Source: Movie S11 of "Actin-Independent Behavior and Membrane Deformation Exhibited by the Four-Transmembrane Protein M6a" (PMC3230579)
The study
The authors express M6a, a membrane protein abundant in the nervous system, in cultured cells. They examine cell shape, membrane behaviour, the movement of M6a molecules and cell adhesion, and test how cells respond to mAb 1B4, a monoclonal antibody that binds M6a on living cells.

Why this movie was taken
Earlier work had linked M6a to membrane trafficking, so the authors watched living cells before and after adding the antibody. The cells are HEK cells stably transfected with M6a. It is a single-panel phase-contrast movie in greyscale, with no fluorescent channel shown, so no compartment is specifically marked. Frames were captured at 1-min intervals. The label "mAb 1B4" in the upper left corner marks the period when the antibody is present; the first frame has no label and the last one does. The methods give 10 µg/ml for antibody added during imaging. There is no printed clock or scale bar, and many frames in the file are repeats (about 116 of 334 are distinct).

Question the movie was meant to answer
Does the appearance of the cells, outside or inside, change after the antibody is added, and if so, when and where?

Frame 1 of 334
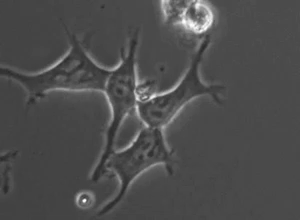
These HEK cells carry a stable M6a transgene, so a neuronal four-transmembrane protein sits in the membrane of kidney-derived cells that keep their shape through actin, microtubules and adhesion to the dish. Cells constantly exchange membrane between surface and interior by endocytosis and recycling. mAb 1B4 binds M6a on living cells, and because an antibody has two arms it could cross-link the protein; the experiment asks whether this disturbs that traffic, the cell edge or adhesion.

No antibody label is present yet, so this is the baseline. Four well-spread cells touch one another at short contacts and send out tapering processes, some forked or fringed with fine projections at the tip. Their edges bow inward between these anchored ends, as expected of cells under contractile tension held at a few adhesion sites. The cytoplasm is thin and mostly smooth. Dark bodies, probably nucleoli, mark the nuclei of the central cells, while the leftmost cell already has a few pale patches whose identity phase contrast cannot settle. No cell shows a crowd of large clear vacuoles. The rounded, refractile cells nearby are poorly attached, perhaps dividing or dying, and make a poor reference for the antibody response.

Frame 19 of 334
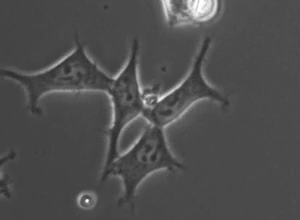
Even without antibody, these M6a-expressing cells keep remodelling their edges, extending some processes and withdrawing others while their bodies stay anchored. The clearest event is in the lowest cell, whose long trailing process shortens to a stub early in the interval and then stays short, while its opposite corner draws out into a fine point. Such a quick collapse suggests that the tip lost its grip and actomyosin tension pulled it in, though no marker shows this. The rightmost cell's forked tip becomes a single process, and the leftmost cell extends its lower process. If each set of repeats is one captured minute, the interval lasts about six minutes and the collapse falls within its first two, mostly in one step, so similar retractions after antibody could not by themselves be attributed to it.

The interior stays free of large clear vacuoles. The leftmost cell's pale patches now look more like nucleoplasm around dark nucleoli than possible vacuoles, so the earlier uncertainty leans toward a normal nucleus.

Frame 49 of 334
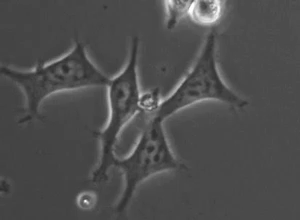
The cells are still unexposed to antibody, and they keep protruding and shifting their bodies while staying joined. Late in the interval, a thin sheet spreads into the gap beneath the refractile body where the central, rightmost and lowest cells meet. Its faint grey and weak edge halo fit a flat lamellipodium, probably pushed out by branched actin. It seems to arise from the upper side of the lowest cell, though the overlap there leaves its owner uncertain. The rightmost cell's nucleus and bulk move outward from the junction, mostly in the last step, leaving a narrowed tail still attached. Pulling by its outer processes probably drives this. The lowest cell's blunt lower end lengthens into a taper, and the central cell's lower process ruffles and ends in a fringed tip.

Dark bodies travel with the rightmost cell's body, supporting their reading as nucleoli. No large clear vacuoles appear, so even brisk spontaneous protrusion leaves the interior ordinary here.

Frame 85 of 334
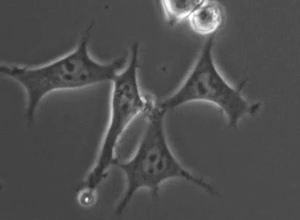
Still without antibody, the cells extend along their anchored ends over roughly twelve minutes, if each set of repeats is one captured minute. The central cell's lower process lengthens until its ruffled tip reaches the small refractile sphere, and the lowest cell draws its outer corner into a long, thin process. The rightmost cell's outer end broadens late into a forked lamella with short spikes, probably driven by new actin assembly and adhesion. The leftmost cell also sends a small lobe past its contact with the central cell.

At the three-cell junction, the refractile body holds together at first, then flattens and loses its compact outline in the last few minutes, leaving granules over the neighbouring edges. It may be a dying fragment breaking up, or material being pulled onto or into the cells; phase contrast cannot say which. This matters because such granules, including those beside the central cell's nucleus, could later pass for an antibody response. No crowd of large clear vacuoles has appeared.

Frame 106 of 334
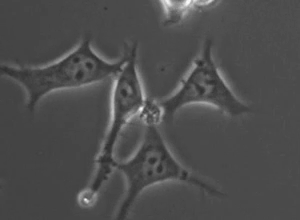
Before antibody, the cells keep turning over local protrusions while their main anchors hold. Over roughly seven minutes, if each set of repeats is one captured minute, the rightmost cell loses its spiked outer fork and tapers to a point, so that lamella was short-lived. The lowest cell absorbs its short spike into a smooth, inward-curving edge and lengthens its lower process. Small dark tufts come and go along the edges and the central cell's lower process, probably actin ruffles folding upward. The leftmost cell's nucleus shifts toward the central cell and its three nucleoli change arrangement, suggesting rotation, which in other cells is driven by cytoskeletal forces.

The junctional body regains a compact, granular form within a minute, shrinks to an irregular bright patch about two minutes later, then is compact again by the next capture and enlarges. Flattening was therefore reversible, so the earlier suggestion that it was breaking up looks wrong; it may be a small living or dying cell changing shape. The granules beside the central cell's nucleus have cleared, and no crowd of large vacuoles has appeared in the four spread cells.

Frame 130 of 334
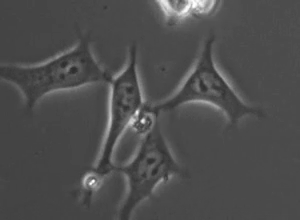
Still without antibody, the cells move from extension toward retraction at several ends, mostly in the last two or three of about eight minutes, if each set of repeats is one captured minute. The lowest cell's long outer process thins, shortens and is nearly gone, while the central cell's lower process pulls back and its body broadens. The small refractile sphere travels back with that process, so it is probably stuck to it, and a thin dark remnant stays beyond it. Loss of adhesion under actomyosin tension would explain both withdrawals.

The leftmost cell's nucleus reverses its earlier shift and moves away from the central cell, leaving a narrowed but attached contact. The rightmost cell rebuilds a spiked outer lamella, which resolves into a fork, while its inner process thins to a bridge. The junctional body stays compact and granular. The spread cells still show no crowd of large vacuoles, so marked retraction belongs to the baseline.

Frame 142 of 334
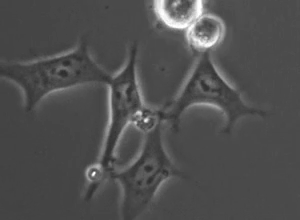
The cells remain without antibody and keep reworking their edges over about four minutes, if each set of repeats is one captured minute. The rightmost cell's lower outer branch lengthens, and its inner end stays bridged to the junction while sending out a short new spur. The lowest cell regrows its outer process, then draws most of it back, and a second spike on its lower end comes and goes, so both look like brief probing.

Near the lowest cell's outer corner, a dark edge tuft gives way to a small ring with a paler centre, and small loops appear at the central cell's lower end. These could be folding ruffles, perhaps closing into macropinosomes; without a fluid marker, uptake is not shown. They matter as a pre-antibody example of vacuole-like structures, though still isolated ones.

In the last two minutes, the smaller of the weakly attached rounded cells slides out from under or beside its larger partner, still touching it, and comes to lie against or over the rightmost cell's upper tip. That cell's main outline holds.

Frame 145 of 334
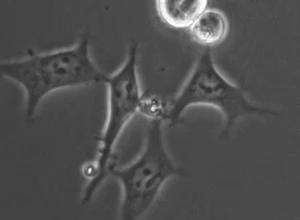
Still without antibody, the cells redistribute cytoplasm and rework many edges in one captured minute, a step no larger overall than those around it. The central cell's lower process becomes continuous with the dark strand beyond the small sphere. That strand was therefore probably a thin, still-anchored end, not a remnant left behind, and cytoplasm has probably flowed back into it. Short dark spikes now project from this process, and another rises from the leftmost cell's upper edge, probably actin-based ruffles or protrusions.

The lowest cell loses the small pale-centred ring near its outer corner, so whether ruffle or vesicle, it was transient. The junctional body flattens again into irregular granules and spreads toward the rightmost cell, whose outer branch lengthens. The rounded cell draws back slightly from that cell's upper tip, which remains extended, so their contact was loose. The spread cells still contain no crowd of clear vacuoles.

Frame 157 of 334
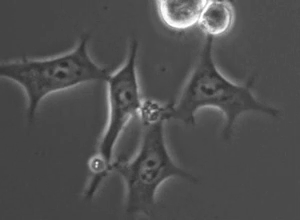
Still without antibody, the cells shift cytoplasm along processes whose tips stay anchored, over about four minutes if each set of repeats is one captured minute. In the first step, the central cell's lower process thins near the small sphere, but its far end holds and the sphere is drawn inward. This supports a persistent anchored end that cytoplasm enters and leaves. A dark tuft beside it comes and goes, probably a ruffle.

The rightmost cell's inner end first narrows to a dark bridge at the junction, then in the last step spreads into a broad, thin sheet, probably actin-driven. Its upper tip lengthens to the rounded cell's edge as that cell moves away, so their contact may be less loose than I suggested. The lowest cell shifts toward the junction, extends its outer process and finishes with a broadened lower end.

The junctional body quickly becomes compact again, so its flattening was reversible. The spread cells show no crowd of clear vacuoles.

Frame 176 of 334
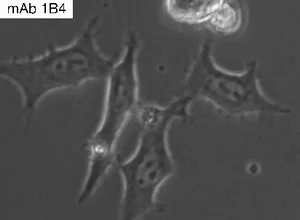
The M6a cells have now met mAb 1B4, and this first labelled view shows edge remodelling but no clear change inside. About four unlabelled minutes come first, if each set of repeats is one captured minute. In them the rightmost cell quickly withdraws its broad inner sheet to a spiked bridge, so that sheet was short-lived, and it raises a tall spike at its outer upper corner.

The picture then goes blank, so how long passed at the antibody addition is unknown. Across the gap, the central cell's lower process fills and widens around the sphere, the lowest cell loses its outer process, and the rightmost cell shortens its tall spike and replaces its lower branch with a broad edge. Short spikes line the leftmost cell's upper edge, probably actin-based, and a dark wedge thickens at the junction, its owner uncertain.

All these behaviours have baseline precedents. The unrecorded time could explain the sudden jump, and fluid flow the new small body in the medium. Focus also seems to have shifted, so blurred nuclei mean little. The spread cells show no crowd of clear vacuoles yet.

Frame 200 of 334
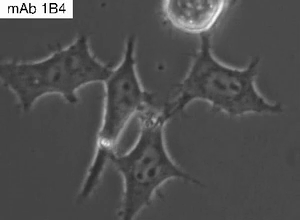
In the first eight or so minutes with mAb 1B4, if each set of repeats is one captured minute, the M6a cells mainly redistribute their cytoplasm and reshape their edges. The central cell's nucleus and body broaden near the leftmost cell, while its lower process narrows to a dark, still-anchored strand and the sphere is drawn inward. The lowest cell regrows its outer process in the second half, and the leftmost cell adds a blunt lower protrusion at the end.

The dark wedge at the junction becomes continuous with the rightmost cell's inner arm, so it probably belongs to that cell. Pale slits open and close within this arm, more like gaps between strands or folds than vacuoles. A loop on its lower edge is also brief, like the pre-antibody ruffles.

The leftmost and rightmost cells look more granular, and a small pale spot appears in the leftmost. This could be early vesicle change, but sharper focus could contribute. No crowd of clear vacuoles has formed, so an antibody effect is not established.

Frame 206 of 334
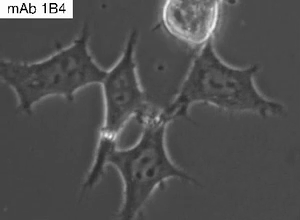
The M6a cells keep redistributing cytoplasm and contacts with mAb 1B4 present, in two steps of about a minute each if each set of repeats is one captured minute. The rounded cell moves down onto the rightmost cell's upper process and becomes narrower. Small loops appear there at first contact, then are lost or hidden, so they are probably membrane folds. The rightmost cell's inner arm thickens into dark folds with a pale slit, and in the second step its outer tip gains a small loop, perhaps a ruffle or forming vesicle.

The central cell's main nucleolus moves toward the lower end while the nuclear outline hardly shifts, so the nucleus may be turning within the cell rather than travelling. The strand below it shortens and the sphere is drawn further in. The lowest cell's corner spreads to meet or overlap that strand, narrowing the gap between the two cells.

The leftmost cell's pale spot persists as one or two short slits, so a vesicle remains possible but unproven. Isolated loops also preceded antibody, and no crowd of clear vacuoles has formed.

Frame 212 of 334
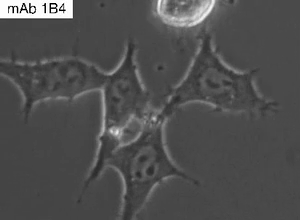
With mAb 1B4 present, the M6a cells show the first modest sign of interior change, as small bright granules become more distinct beside the leftmost cell's nucleus and a few dot the rightmost cell's lower side. They could be endosomes or other vesicles, but focus and pre-existing granularity remain alternatives; no crowd of clear vacuoles has formed.

The interval holds two distinct steps. In the first, the rounded cell lifts off the rightmost cell's upper process, leaving faint strands between them while the tip stays extended. The rightmost cell smooths its outer edge to one taper and closes its inner arm's pale slit, so that slit was a fold or gap. In the second, it rebuilds the corner and frays its tip into spikes, while the leftmost cell withdraws its upper corner, leaving a thin line like a retraction fibre. A thin sheet, probably a lamellipodium of uncertain owner, spreads into the gap between the central and lowest cells. All this edge turnover has baseline precedents.

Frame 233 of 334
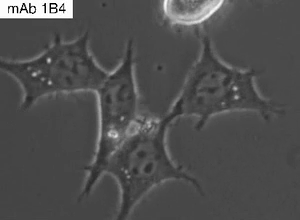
The M6a cells are now building up discrete, bright vesicle-like bodies in their cytoplasm, the clearest interior change so far and one with no match before antibody. Over about seven minutes, if each set of repeats is one captured minute, the granules beside the leftmost cell's nucleus grow brighter and more numerous. A second group brightens on the outer side of the rightmost cell's nucleus, already discrete after the first step, a small cluster gathers beside the lowest cell's nucleus, and a spot appears in the central cell late on. The steady rise across cells, while the lowest cell's nucleoli stay equally sharp, makes focus a weaker explanation. Cross-linked M6a may be driving endocytosis: in other HEK293 cells an anti-M6a antibody reduces surface M6a and carries it into endosomes within an hour (PMC5611492). Here, endosomes may be swelling or fusing near the nucleus, but no marker shows their origin or contents.

At the edges, the leftmost cell draws up a spiked corner, the rightmost sends out a lower spur, and the gap between the central and lowest cells mostly closes midway. Such remodelling still resembles baseline.

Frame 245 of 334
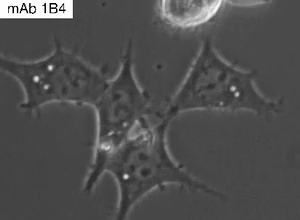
The M6a cells now seem to be consolidating their vesicles into fewer, larger ones over roughly four minutes, if each set of repeats is one captured minute. The lowest cell's cluster of fine granules becomes a single bright body in the first step, which then persists. The leftmost cell's group resolves more gradually into three prominent bodies, the last merging or overlapping in the final step. The rightmost cell keeps its main pair. Homotypic fusion of endosomes or macropinosomes would explain fewer but bigger bodies, and their phase-bright look suits fluid-filled compartments, but the fusion itself falls between captures. The central cell gains small spots beside the sphere, where shed sphere material is an alternative.

Edges still turn over as at baseline: the rightmost cell resorbs its lower spur, a thin sheet partly fills the gap above the junction, and the lowest cell's outer process forks, then lengthens late. The sphere moves back outward along the central cell's process, reversing its earlier inward drift.

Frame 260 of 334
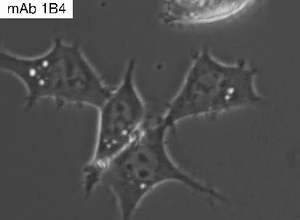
The M6a cells now retain their large vesicles while adding smaller ones. Over about five minutes, if each set of repeats is one captured minute, the leftmost cell keeps its three main bodies as small spots appear among them, suggesting continued vesicle formation or growth alongside any fusion. The central cell's fine spots resolve into a row of discrete bodies, and the one nearest the junction enlarges. They stay in the cytoplasm while the sphere moves outward, making my suggestion of shed sphere material less likely.

The lowest cell's single vesicle travels steadily around its nucleus, probably by microtubule transport. The rightmost cell keeps its pair but loses its fainter third spot, whether by fusion, shrinkage or leaving focus.

The central cell retracts its upper process in the first step, briefly leaving a thin fibre, and the gap below it narrows to a bright seam against the lowest cell. The rightmost cell withdraws its outer process late. This edge turnover still matches baseline, so the response remains clearest inside.

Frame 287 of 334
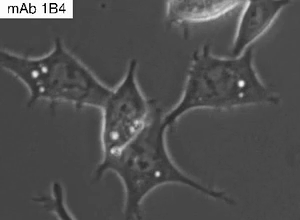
The M6a cells keep merging their vesicles, now most clearly in the central cell. Over about nine minutes, if each set of repeats is one captured minute, its small bodies line up into a thin streak in the first step, resolve into two spots, and by the fourth step have become a single bright body that persists. This stepwise sequence strengthens the case for homotypic fusion, although the membranes cannot be resolved. Smaller bright spots remain beside the junctional granules. The rightmost cell's pair becomes more unequal, perhaps through fusion or fluid exchange. The leftmost cell keeps three bodies, and the lowest cell's vesicle remains single while shifting toward its outer process, with fine granules nearby hinting at continued formation.

A gap at the three-cell junction opens, then closes under a thin sheet, probably a lamellipodium. The rightmost cell withdraws its upper process midway. In the last step, the central cell retracts its lower process, drawing the sphere inward, and a newly arriving cell reaches the rightmost cell's upper corner. This edge motility still has baseline precedents.

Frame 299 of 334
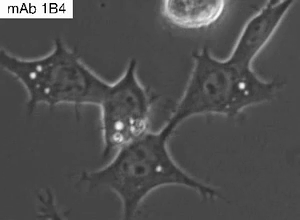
The M6a cells now hold their large vesicles steady as small ones continue to appear. Over about four minutes, if each set of repeats is one captured minute, the lowest cell keeps a single prominent body, the leftmost keeps three and the rightmost keeps its unequal pair. The central cell keeps its largest body and also shows one or two smaller bright ones against the inner side of the junctional granules. Fine spots become visible among the leftmost cell's bodies and along the rightmost cell's lower side, which suggests continued vesicle formation, though nuclei also look crisper late and sharper focus could contribute. The sphere and junctional body draw close to the central cell's main vesicle but stay granular inside, unlike the uniformly bright vesicles, so they should not be counted with them.

At the edges, the sheet above the junction withdraws in the first step, and a faint new one starts at the end. The lowest cell draws out a corner beneath the retracting central cell. The arriving cell meets the rightmost cell by a narrow tip, then broadens into a wide contact by adhesion or overlap, so antibody has not abolished spreading or cell contact.

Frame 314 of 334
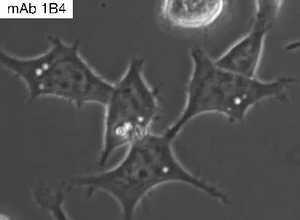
The M6a cells keep their large vesicles near the nuclei and add no obvious new ones over about five minutes, if each set of repeats is one captured minute, so the internal response seems to be levelling off. The rightmost cell's small vesicle circles partway around its large partner without merging, so even close neighbours need not fuse quickly. Fine spots in the leftmost cell, and one of two along the rightmost cell's lower side, fade or disappear; fusion, shrinkage or drift out of focus could explain this. The lowest cell's vesicle stays single. The central cell's main vesicle shifts around the sphere until the two overlap, making its size hard to judge, while one small vesicle comes to stand clear of the junctional granules.

The arriving cell moves its nucleus and bulk toward the rightmost cell, trailing a narrow tail, and its neck becomes a broad, straight seam, probably a cell–cell adhesion. The lowest cell extends the corner beneath the central cell into a process that fans into spikes, then resolves into one long taper. Migration, protrusion and contact-making therefore continue with antibody present.

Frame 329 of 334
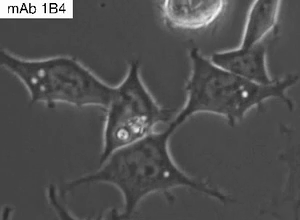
The M6a cells keep their large vesicles through about five more minutes, if each set of repeats is one captured minute, supporting a levelling-off of the internal response. The leftmost cell still has three bodies, but its upper one broadens and fades while the rightmost cell's main vesicle stays sharp, so it is probably shifting in depth. The lowest cell keeps one. The rightmost cell's small vesicle swings further around its large partner, rocking back once, without merging, so proximity alone does not bring fusion. The central cell's main vesicle parts from the sphere and moves against the granular body, where it and its small neighbour become hard to tell from the granules. The sphere is left as a separate ring-like body.

The outlines keep changing. The leftmost cell smooths its spiked upper corner midway, and the central and lowest cells close the gap between them along a bright seam. A pale oval at the three-cell junction changes shape with the neighbouring edges, so it is more likely a gap or thin sheet than a vacuole. The arriving cell shortens and flattens along the rightmost cell, lengthening their seam, which supports lasting contact. What follows behind it may be a second cell.

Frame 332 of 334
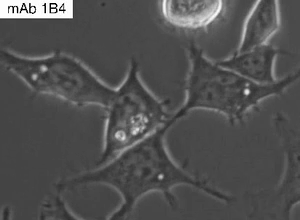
The M6a cells still carry large vesicles, but the leftmost cell now has two where it had three, a change that falls in one captured step of nominally a minute. The faintest of that cell's bodies disappears as its lower corner is absorbed into a smooth edge, while its upper body, blurred until now, sharpens again. Drift out of focus as the cell changes shape is therefore a likely explanation, though shrinkage or fusion with a neighbour remains possible. The rightmost cell's small vesicle swings above its large partner and stays separate, and the lowest cell keeps its single one.

The pale oval at the three-cell junction collapses into the bright seam between the central and lowest cells, supporting a gap or thin sheet rather than a vacuole. A beaded boundary now separates the arriving cell from the one behind, strengthening the two-cell reading. The rightmost cell resolves its outer fork into one long process, so protrusion continues with antibody present.

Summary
These HEK cells keep M6a in a membrane that is continually protruded, withdrawn and exchanged with internal compartments. Times are nominal, at three movie frames per captured minute, and a blank gap at antibody addition hides an unknown time. For 57 captures, nearly an hour, without antibody, the four spread cells extended and retracted processes, made brief lamellae and loops, shifted their nuclei and formed no crowd of bright vesicles. mAb 1B4 is first seen with cells at frame 176, and only edge remodelling followed at first. Fine bright granules became distinct about 12 min later (frame 212), discrete bodies over the next few minutes (clear by frame 233, about 19 min), and by about 28 min (frame 260) all four cells held bright bodies. Falling numbers and growing size suggest homotypic fusion, most clearly in the lowest cell (within one step, by frame 236) and the central cell (four bodies to one, frames 260 to 272). The main bodies grew little after about 30 min, while migration, protrusion and cell contact continued. Antibody cross-linking of M6a probably increased endocytosis or altered endosome maturation, but no marker shows this. Other work supports the idea: an anti-M6a antibody lowers surface M6a in HEK293 cells and carries it to endosomes and LAMP1 compartments (PMC5611492), and cross-linking antibodies to another receptor drive actin-dependent uptake resembling macropinocytosis (PMC9974993).

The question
The movie answers clearly for the inside: after antibody, bright vesicle-like bodies build up in the cytoplasm, mostly beside nuclei, in all four followed cells. Frames 1 and 130 lack them, frame 200 shows at most a doubtful spot, frames 212 to 233 show the onset and frame 260 the established state. In frame 332 they persist in three cells, while the central cell's lie against granular material and are hard to separate from it. For the outside the answer is partial: edges kept changing, but similar retractions, spikes and ruffles preceded antibody. Cell bodies look broader and their edge halos weaker after addition, yet some broadening began earlier and focus shifted. Causation is also only partly supported, because there is no control antibody, M6a-negative cell or mock medium change here.

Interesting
1. The arriving cells at the rightmost cell's upper side show no comparable large vesicles in frame 332, although they share the medium. They may carry less surface M6a or differ in uptake; for another receptor, uptake triggered by cross-linking antibody depends on surface density (PMC9974993). Confidence is moderate, as their history is mostly off-screen. Labelling M6a and antibody together would test whether vesicle load follows expression.

2. The rightmost cell's small vesicle stayed close to its large partner for about 25 min, swinging about halfway round it without merging, whereas the central cell's bodies apparently coalesced within four minutes. Fusion may depend on vesicle identity or maturation, not just proximity. Confidence is moderate, since depth is unresolved. Rab5, Rab7 and LAMP1 reporters with a fluid dextran and three-dimensional imaging would test this.

3. The refractile sphere and granular junctional body ended within the central cell's outline, where frame 332 shows a ring-like body and a granular cluster. The sphere can be followed into the ring, and the cell's main vesicle moved from beside it to the cluster. The cell may have engulfed sphere and granules, or they may lie on top. Confidence is low. Confocal sections with a membrane dye and a pH-sensitive label on the debris would decide, and comparing cells without antibody would show whether 1B4 matters.

